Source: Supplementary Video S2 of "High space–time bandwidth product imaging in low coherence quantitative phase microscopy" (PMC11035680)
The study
The authors combine a filtered white-light (632 nm, 10 nm bandwidth) Linnik interference microscope with a computation, the Hilbert spiral transform, that calculates a phase map from a single interferogram, and test it on fabricated structures, fixed cells and live cells.

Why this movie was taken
It is the long-term live-cell test. Unlabelled, untreated human osteosarcoma U2OS cells sit on a reflecting silicon wafer in a PDMS chamber under a coverslip, imaged at room temperature with a 60×/1.2NA objective. There is no fluorescent marker. The single panel is the reconstructed phase map; colour gives phase in radians (bar from -2, dark blue, to 8, dark red). Phase depends on both thickness and refractive index, so it is not height alone. One interferogram was taken every 30 s for almost 3 h; 342 frames, no printed clock. Scale bar 20 µm.

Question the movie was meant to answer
Can single-shot phase imaging follow living cells and their interior over hours, and what do the cells and the structures inside them do during that time?

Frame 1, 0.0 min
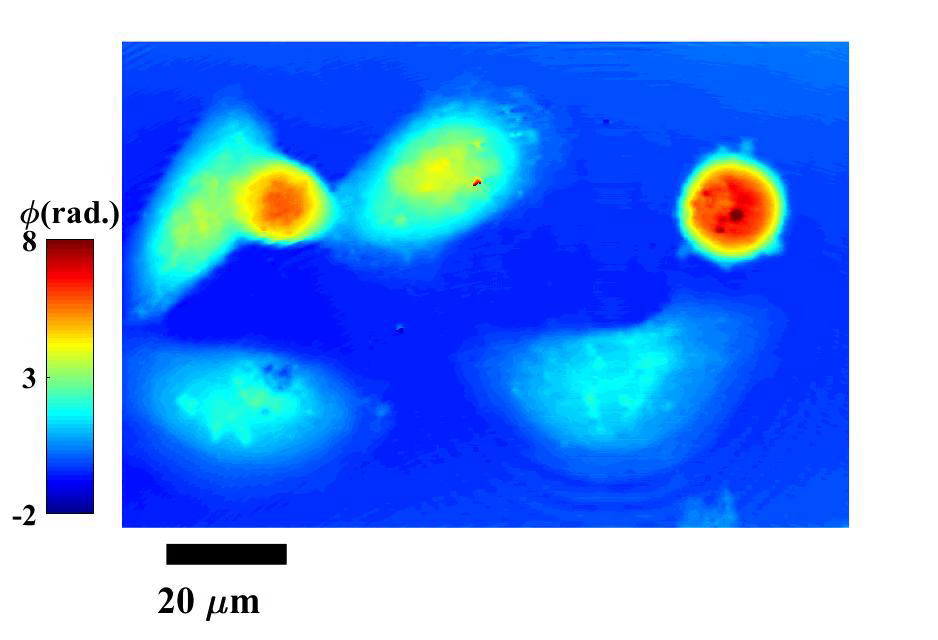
These are U2OS osteosarcoma cells, adherent and migratory. A U2OS cell normally pulls itself flat by anchoring integrin adhesions to the surface, pushing out thin actin-driven lamellae and contracting with myosin, while vesicles and organelles travel on microtubules around the nucleus. With no label, contrast comes from thickness times refractive index excess over the medium, so it largely tracks how much protein-rich material is stacked at each point. The experiment asks whether shape and interior can be followed for hours, though room temperature should slow motility and transport.

Four cells are well spread: phase is highest over their central, probably nuclear and perinuclear, regions and fades into thin margins. The lower right cell has a smooth concave edge, as expected where contractile actin spans adhesions, and a broad thin skirt elsewhere. Two cells are rounded, one pressed against a spread neighbour and one isolated, about 17 µm across and reaching 6–8 radians because its contents are piled up rather than spread. The isolated cell holds dense granules and carries short rim projections, either blebs or retraction fibres. Rounding could mean mitosis, poor attachment or early death; I see no clear chromosome plate, so one frame cannot decide.

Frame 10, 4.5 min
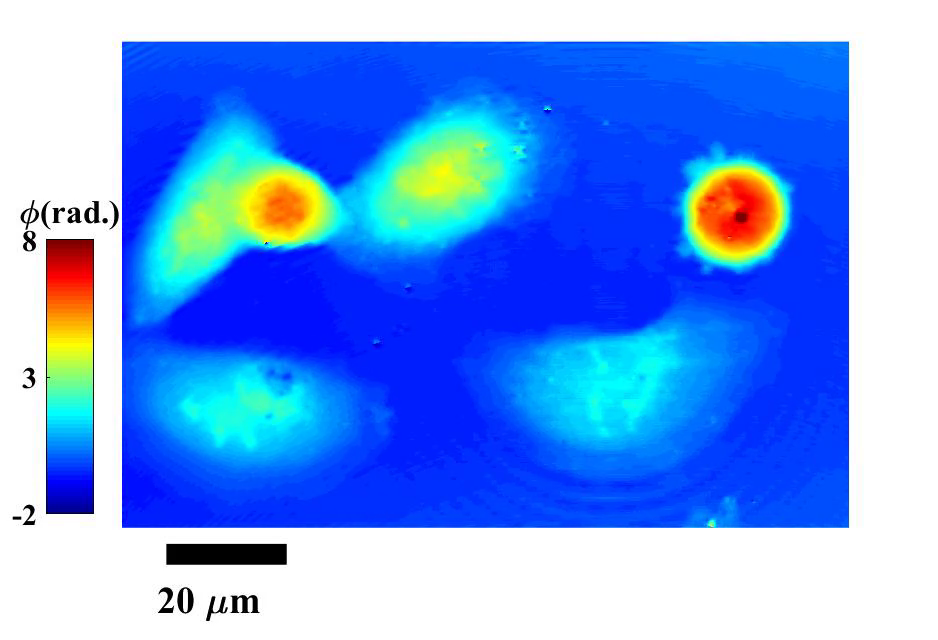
The isolated rounded cell is actively remodelling its surface while its body stays round, of similar width and equally dense. Its rim projections change from frame to frame: those at the top shrink to small knobs by 2 min, a larger one stands out at 3 min, and by 4-4.5 min broader ones sit toward the upper left. Retraction fibres stay anchored, so this turnover favours blebs or small ruffles, resolving part of my earlier uncertainty. In blebs of other cells, pressure pushes the membrane off the actin cortex and actomyosin then pulls it back within a minute or two; 30 s sampling cannot show which mechanism acts here. The cortex is probably still active, but mitosis, failed attachment and early apoptosis remain possible. Its largest dense granule persists.

The other rounded cell appears to draw out a short taper toward its spread neighbour, perhaps through adhesion. The spread cells keep their outlines; their small common shift looks like stage drift, not migration.

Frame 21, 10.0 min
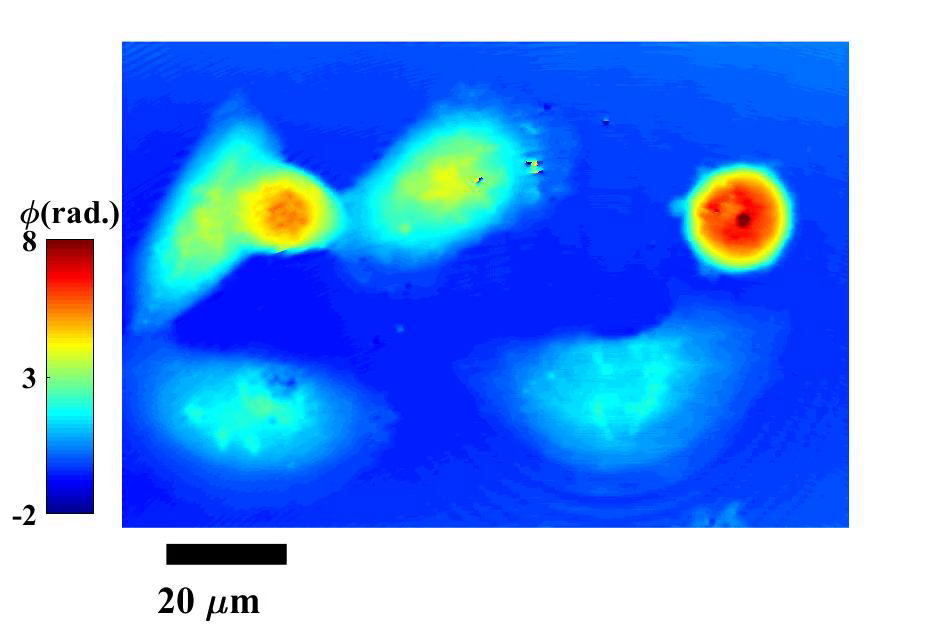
The isolated rounded cell keeps turning over its surface without spreading or dividing. The cluster on its upper left has largely gone by 5.5 min while a knob stands out at the lower right; others then appear around the rim, and by 10 min the clearest is a single one on the left. Because the sites change from minute to minute while the body keeps its width and high phase, the cell probably retains a contractile cortex under pressure, with local blebs pushing out and being pulled back, though small ruffles could look similar. Its largest granule holds nearly the same place, so it is not being carried over long distances. With no furrow, flattening or shrinkage, the cell's fate stays open.

The other rounded cell keeps its taper toward the spread neighbour, consistent with an attachment there, while its peak phase eases from about 5.6 to 5.3 radians. That neighbour carries a faint thin skirt along its lower edge that has been there from the start and does not grow. A flickering speck in its body stays put in the image while the cells drift, so it is an optical blemish, whereas specks at its right margin travel with the cell and are probably refractile granules. The other spread cells hold their shapes, including the concave edge, suggesting stable adhesion.

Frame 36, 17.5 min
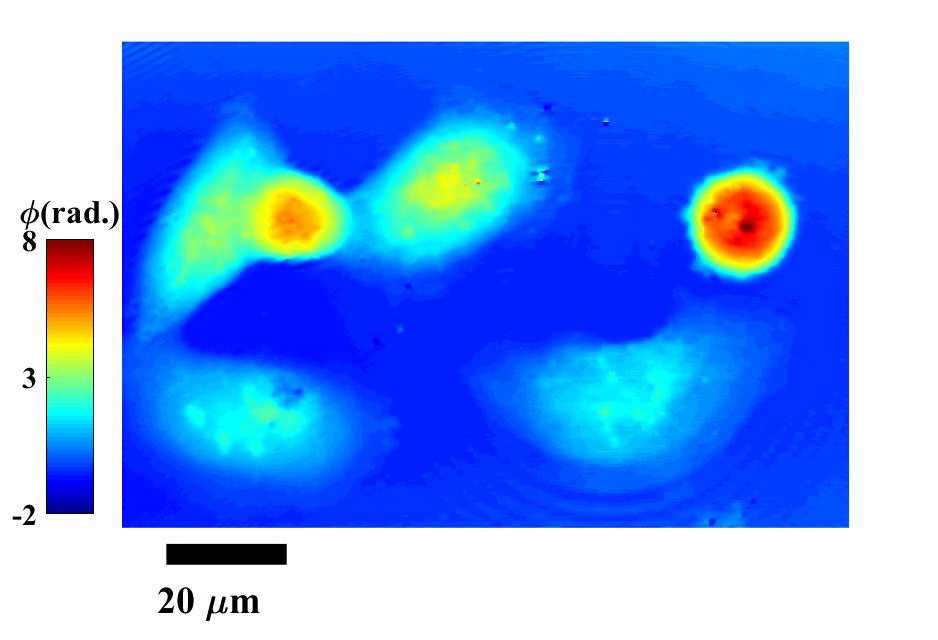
The isolated rounded cell still renews its surface projections without changing its overall state. The knob on its left is shrinking by 11 min as another stands out at the top; projections then appear at the upper right and underside by 12.5 min, at the top at 14 min, and at the upper right and lower left by 17.5 min. Such turnover on an unchanged round, dense body still fits local blebbing of a pressurised, contractile cortex. Its main granule stays near the centre while smaller inclusions change appearance around it, perhaps through short-range jostling or focus.

The elongated cell begins to close the corner between its lower tip and the lower left cell: the open gap there now ends at least 3 µm farther in than at 10 min, beyond the common drift. This is probably slow actin-driven spreading of a thin margin. The attached rounded cell looks blunter by 17.5 min, but its densest part has moved only about 0.5 µm beyond drift, close to the measurement limit, and it remains in contact.

The skirt below the central spread cell persists without growing, so it is a stable thin margin. The other spread cells remain anchored.

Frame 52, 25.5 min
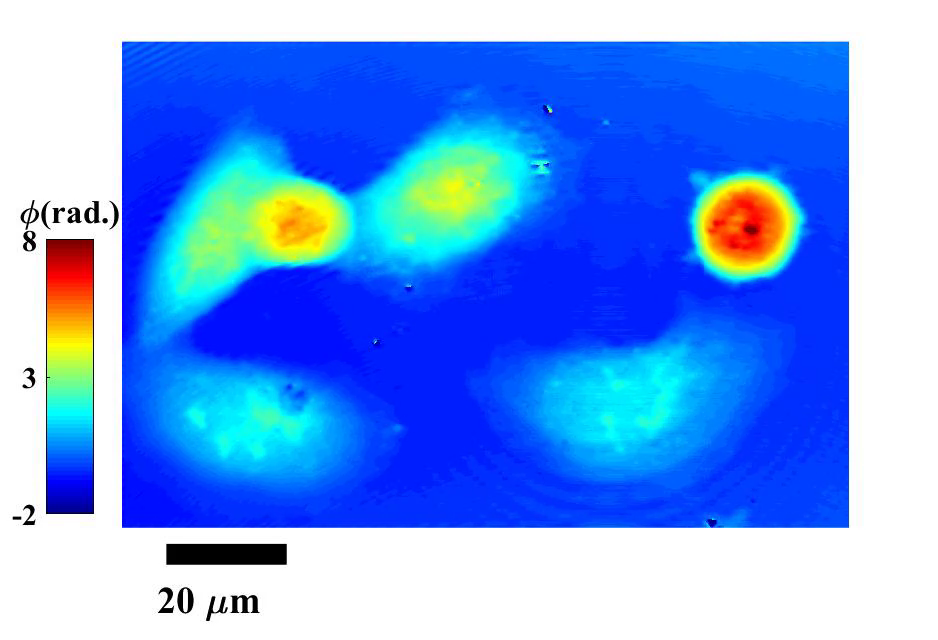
The isolated rounded cell stays in the same blebbing-like state, neither flattening nor dividing. It pushes out a narrow projection at the upper left by 19 min and a broader one at the lower left by 20 min. Others follow on the left and right by 21.5 min, only small ones remain at 23 min, and a fresh knob stands at the upper left by 25.5 min. Sites shift within a minute or two while the body keeps its width and high phase, so the cortex probably still contracts and repairs itself locally. Its main granule and the smaller group to its left keep their arrangement, which suggests a crowded interior with no long-range transport.

The elongated spread cell keeps closing the corner above the lower left cell: phase there rises from near the level of the medium and the free lower margin advances just under 1 µm beyond drift, which fits continued slow spreading. Its upper tip appears to shorten and blunt slightly, perhaps by releasing a weak adhesion, though that margin is near the noise. The attached rounded cell keeps its contacts while its central phase goes on easing, to about 5.2 radians; this has continued since the start, so gradual flattening is more likely than a focus change alone. The other spread cells remain anchored.

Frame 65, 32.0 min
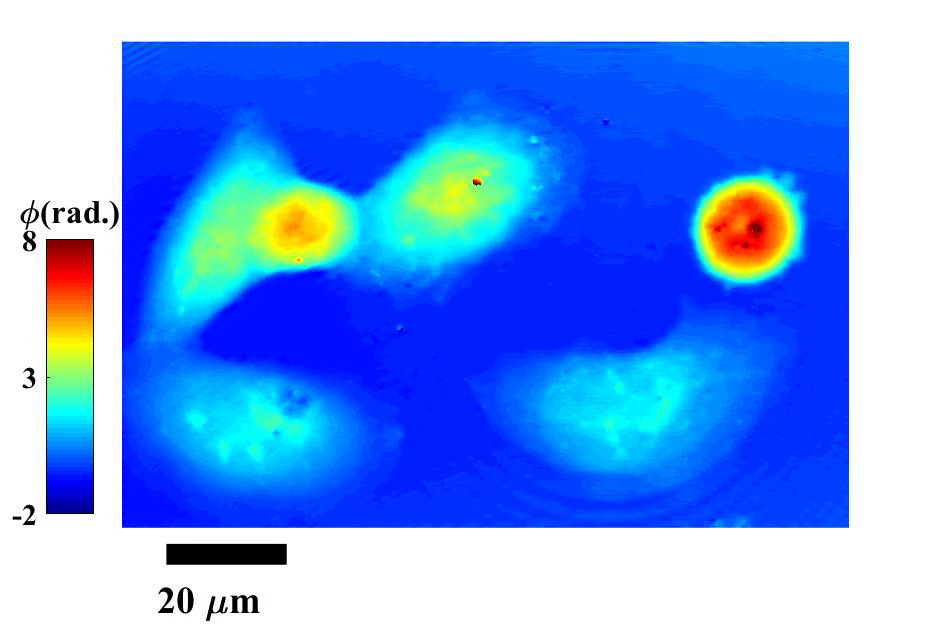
The isolated rounded cell keeps its surface turning over, and this interval shows the timing well. The old upper-left knob is shrinking by 26.5 min while a large one bulges from the underside. That one is smaller a minute later, and by 29 min the prominent projection is at the lower left. The rim carries only low bumps at 30 min, then new projections rise at the upper right by 31-32 min. A lifetime of one to a few minutes, with the body unchanged, is what local cortical failure and actomyosin recovery would give, although actin itself is not visible. The largest granule sits within about 1 µm of its earlier place, so local jostling is enough to explain it.

The elongated cell's upper tip again looks pointed, so the blunting I suggested was not a lasting retraction. Its lower margin advances about another 1 µm and its corner with the lower left cell fills in further, so the two cells' thin margins now meet where a gap lay at the start. The attached rounded cell remains wedged between its neighbours. In the lower left cell, a persistent low-phase patch beside the dense centre may be a vacuole cluster or a reconstruction fault. The other spread cells remain anchored.

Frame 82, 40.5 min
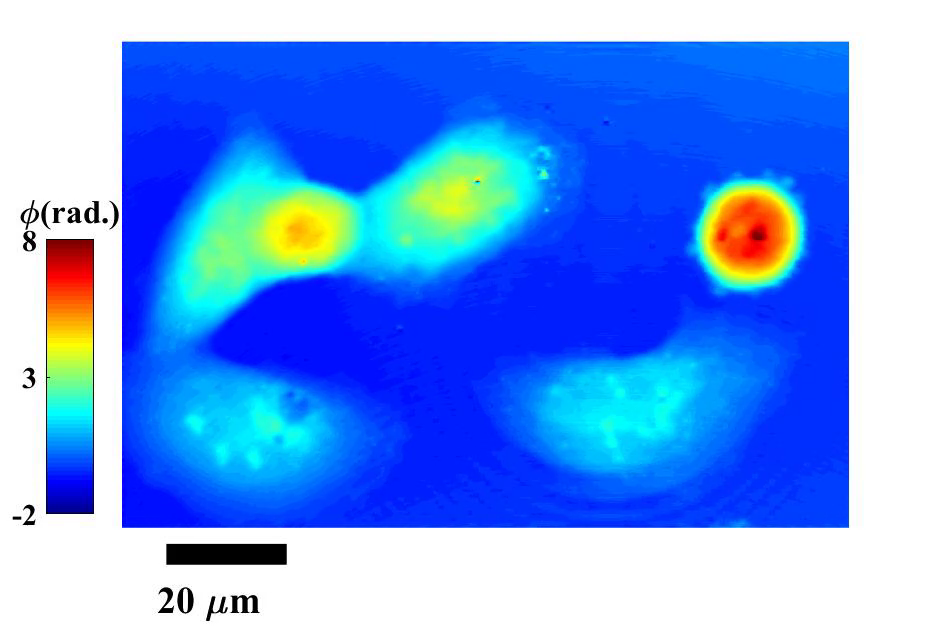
The isolated rounded cell goes on blebbing and now shows one full cycle of a large projection. By 33.5 min it has smaller ones at its upper right and lower left; by 35 min a broad one, about 3 µm long, stands out from the underside. This is still there at 36 min and reduced to a stub by 37.5 min, after which only small knobs line the rim. The body stays round and dense, so the cell probably still reassembles contractile cortex under detached membrane rather than losing volume. Its main granule again stays near the centre.

The elongated cell goes on spreading, its lower margin gaining a little over 1 µm of the gap, and the attached rounded cell's central phase slips to about 4.8 radians. The central spread cell carries a cluster of small dense granules at its right margin, clearer from 33.5 min, some ring-like by 39-40.5 min. They travel with the cell, which argues for real vesicles or lipid droplets, or a small surface ruffle. In the lower left cell the low-phase patch persists as a compact, rounded area, which favours a vacuole somewhat over a random reconstruction fault. The lower right cell stays anchored.

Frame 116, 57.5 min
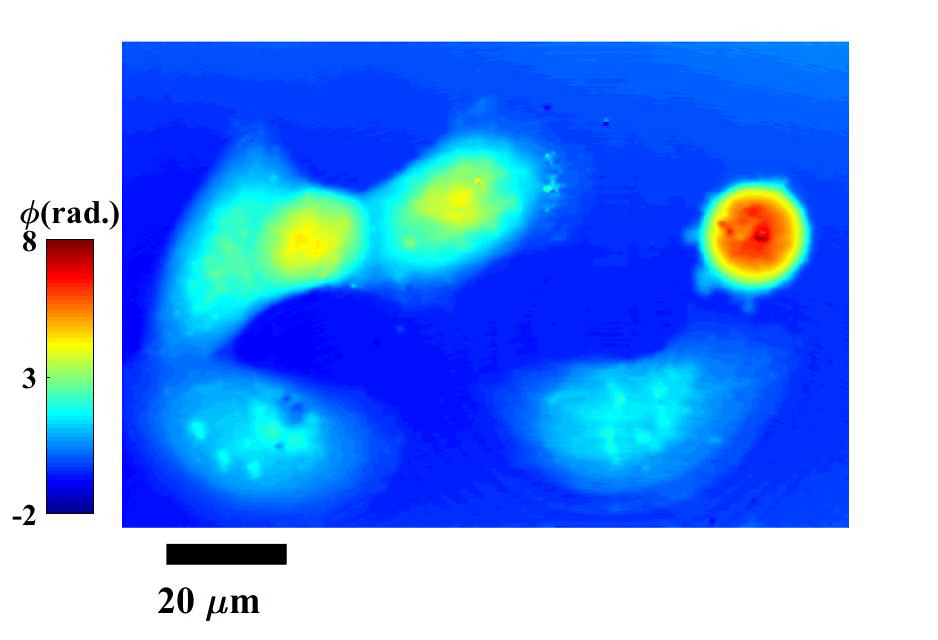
The two cells in contact are redistributing their mass in opposite directions. The attached rounded cell broadens as its central phase falls from about 4.8 to 4.4 radians, and its dense region shifts about 1 µm toward the central spread cell, which suggests slow flattening, although a refractive-index change could contribute. The elongated cell thins as well, and its lower margin carries on its steady creep into the gap by about another 3 µm, probably by actin-driven spreading. The central spread cell instead concentrates its mass a little: its dense body draws back from the granule cluster at its edge while its core phase rises slightly. A thin projection is clearer on its upper margin from about 52 min, so actomyosin contraction may be pulling the body in while the periphery stays attached or ruffles.

The isolated rounded cell keeps blebbing without dividing or spreading, but from about 48 to 52 min its body turns slightly oval, about 16.5 by 18 µm, then rounds up again by 54-55 min, probably through uneven cortical tension. At 57.5 min it has projections at left, lower left and underside. Its left granule group fades at 54.5 min and looks rearranged at 57.5 min, through internal movement or focus. The lower cells hold their shapes, and the putative vacuole persists.

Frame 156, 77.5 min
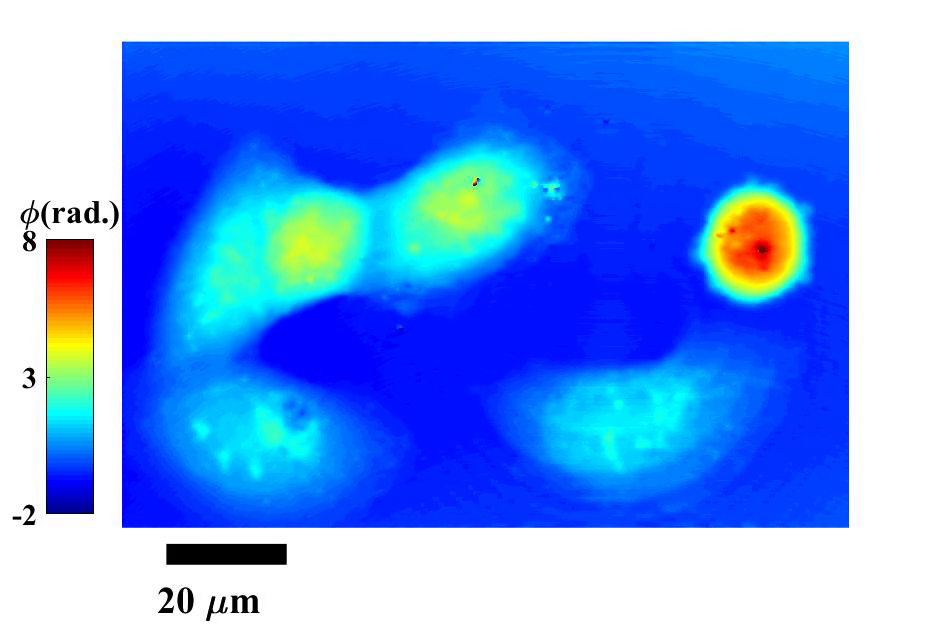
The isolated rounded cell stretches into an oval again: slightly from about 67.5 min and most clearly at 76-77 min, when its body measures about 16 by 18 µm. Uneven cortical tension or a weak adhesion could stretch it this way, and an earlier oval phase near 50 min had relaxed within minutes; there is no furrow, so this is not evidence of division. Blebbing continues, with large projections at the upper right and right side at 67.5 min and mostly small knobs by 77.5 min. Its main granule persists.

The attached rounded cell keeps flattening, its central phase dropping below about 4 radians, while the elongated cell's lower margin advances perhaps another 3 µm into the gap and its own body thins further, which supports slow spreading. The central spread cell's core phase also falls, so the mass concentration I described earlier did not last, although a small global phase change could contribute. A thin lamella is clearer beyond its edge granules from about 61 min, and those granules gather into a tighter cluster, probably carried by local actin remodelling. The lower cells stay anchored.

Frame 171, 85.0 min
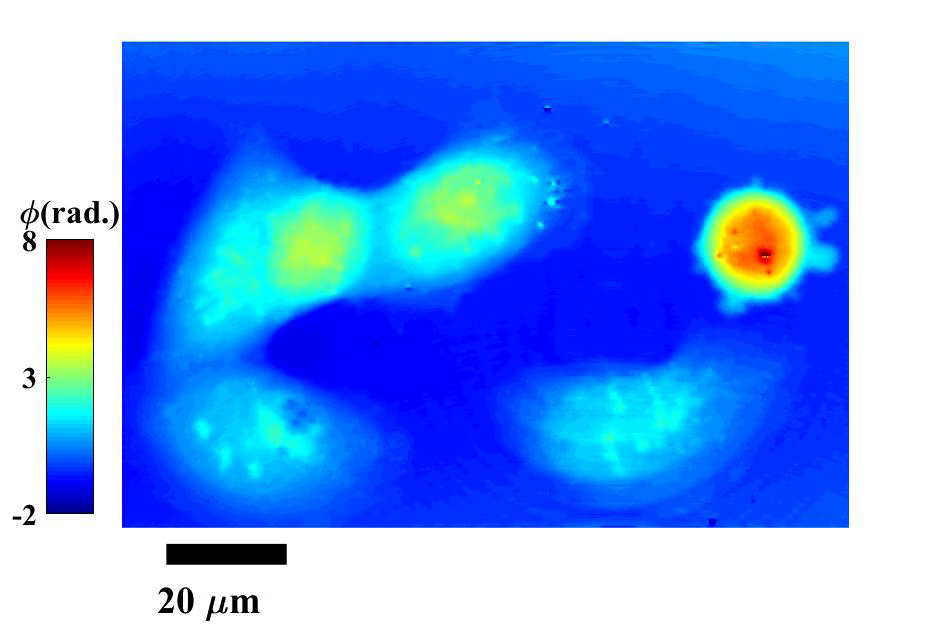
The isolated rounded cell relaxes back toward a circle and then blebs more strongly. Its body, about 16 by 18 µm at its most oval, is now about 16.6 by 17.4 µm, so the elongation I described was reversible, which fits shifting cortical tension better than a lasting adhesion. Single projections come and go, at the top at 80 min and on the left at 84 min. Within the next minute, two large ones reach out to the right, up to about 5 µm, with a third at the lower left. That speed suggests cytoplasm flowing under pressure into detached membrane. The main granule has moved from about 1.5 to 2.3 µm off-centre, toward the cell's lower side, through cytoplasmic flow or a slight roll of the body. The body's phase dips slightly, but the spread cells dim a little too, so I cannot infer lost material. There is still no furrow.

The attached cell's core dims at about its earlier pace, to about 3.5 radians, though part of this may be the shared dip, and the elongated cell's lower margin gains about 1.5 µm, also at its earlier pace. The central cell's edge granules loosen into a strip, probably through local membrane remodelling, although focus could contribute. The lower cells stay anchored.

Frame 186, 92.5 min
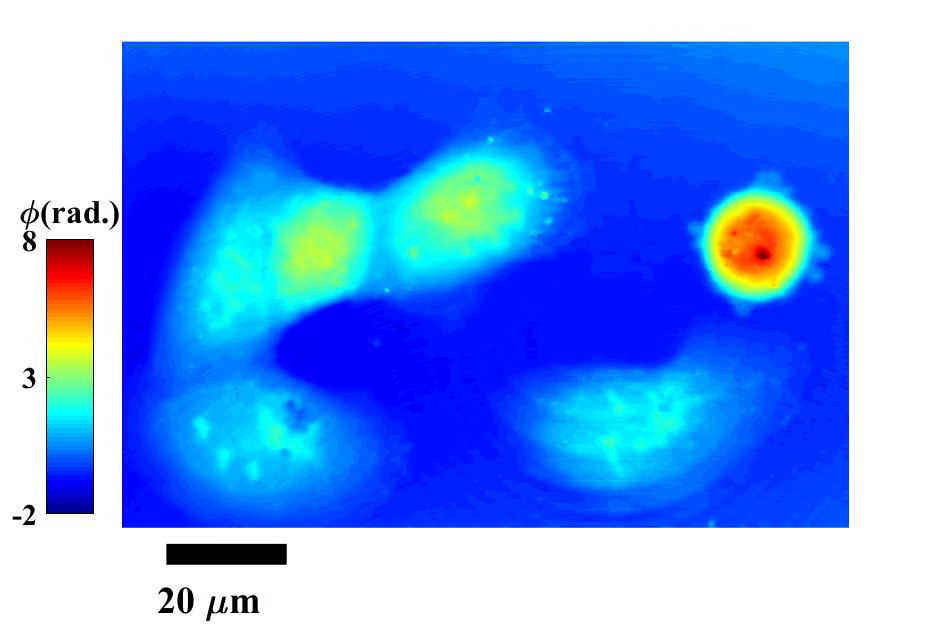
The isolated rounded cell pulls back its burst of large blebs within about a minute. The two long projections on the right are nearly gone by 86 min, leaving small knobs; new ones form at the underside by 89-90 min, then at the top and right by 92.5 min. Because the body stays round and its central phase recovers slightly, the cell has probably rebuilt contractile cortex under the detached membrane, and the earlier dip was not lasting loss of material. Its main granule persists, with no furrow.

The elongated cell again advances into the gap, its edge moving steadily by about 1.5 µm while the lower left cell's interior stays put. This fits slow actin-driven spreading. The attached cell has stopped flattening; its dense body keeps straight sides and a thin low-phase seam separates it from the central cell, so they remain distinct neighbours.

The central cell's edge granules spread farther apart, and specks appear along its lower margin near the contact, possibly vesicles or ruffles. The putative vacuole persists and the lower right cell stays anchored.

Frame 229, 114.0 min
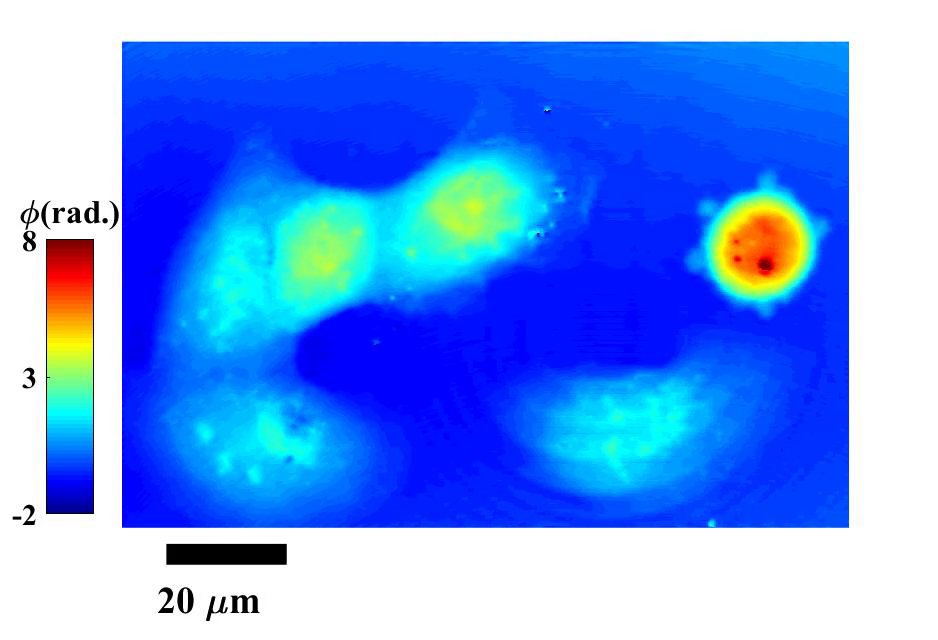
The isolated rounded cell keeps blebbing while its main granule is displaced. The granule, about 2.3 µm off-centre at 92.5 min, reaches about 4.5 µm toward the cell's lower side near 108 min and sits about 3.5 µm out by 114 min, probably through cytoplasmic flow or a slow roll of the weakly held body. The cell extends a large bleb at the lower right by 105-107 min and a broad one at the lower left by 110.5 min, then carries smaller ones around its rim by 114 min, still round and without a furrow.

The central cell gives the clearest sign of movement at its margin: its brightest edge granule slides about 5.5 µm toward the lower margin between about 97.5 and 101 min, in successive steps of up to about 2 µm per frame. Motor-driven transport or flow of the thin margin could carry it. The cell also develops a thin pointed projection on its upper margin, clearest by 114 min, above a smooth concave edge, probably a tensed margin held by an adhesion.

The elongated cell advances about another 3 µm into the gap, steadily enough to fit continued actin-driven spreading, and its attached neighbour's core dims slightly, so slow flattening may continue. The lower left cell's low-phase patch persists.

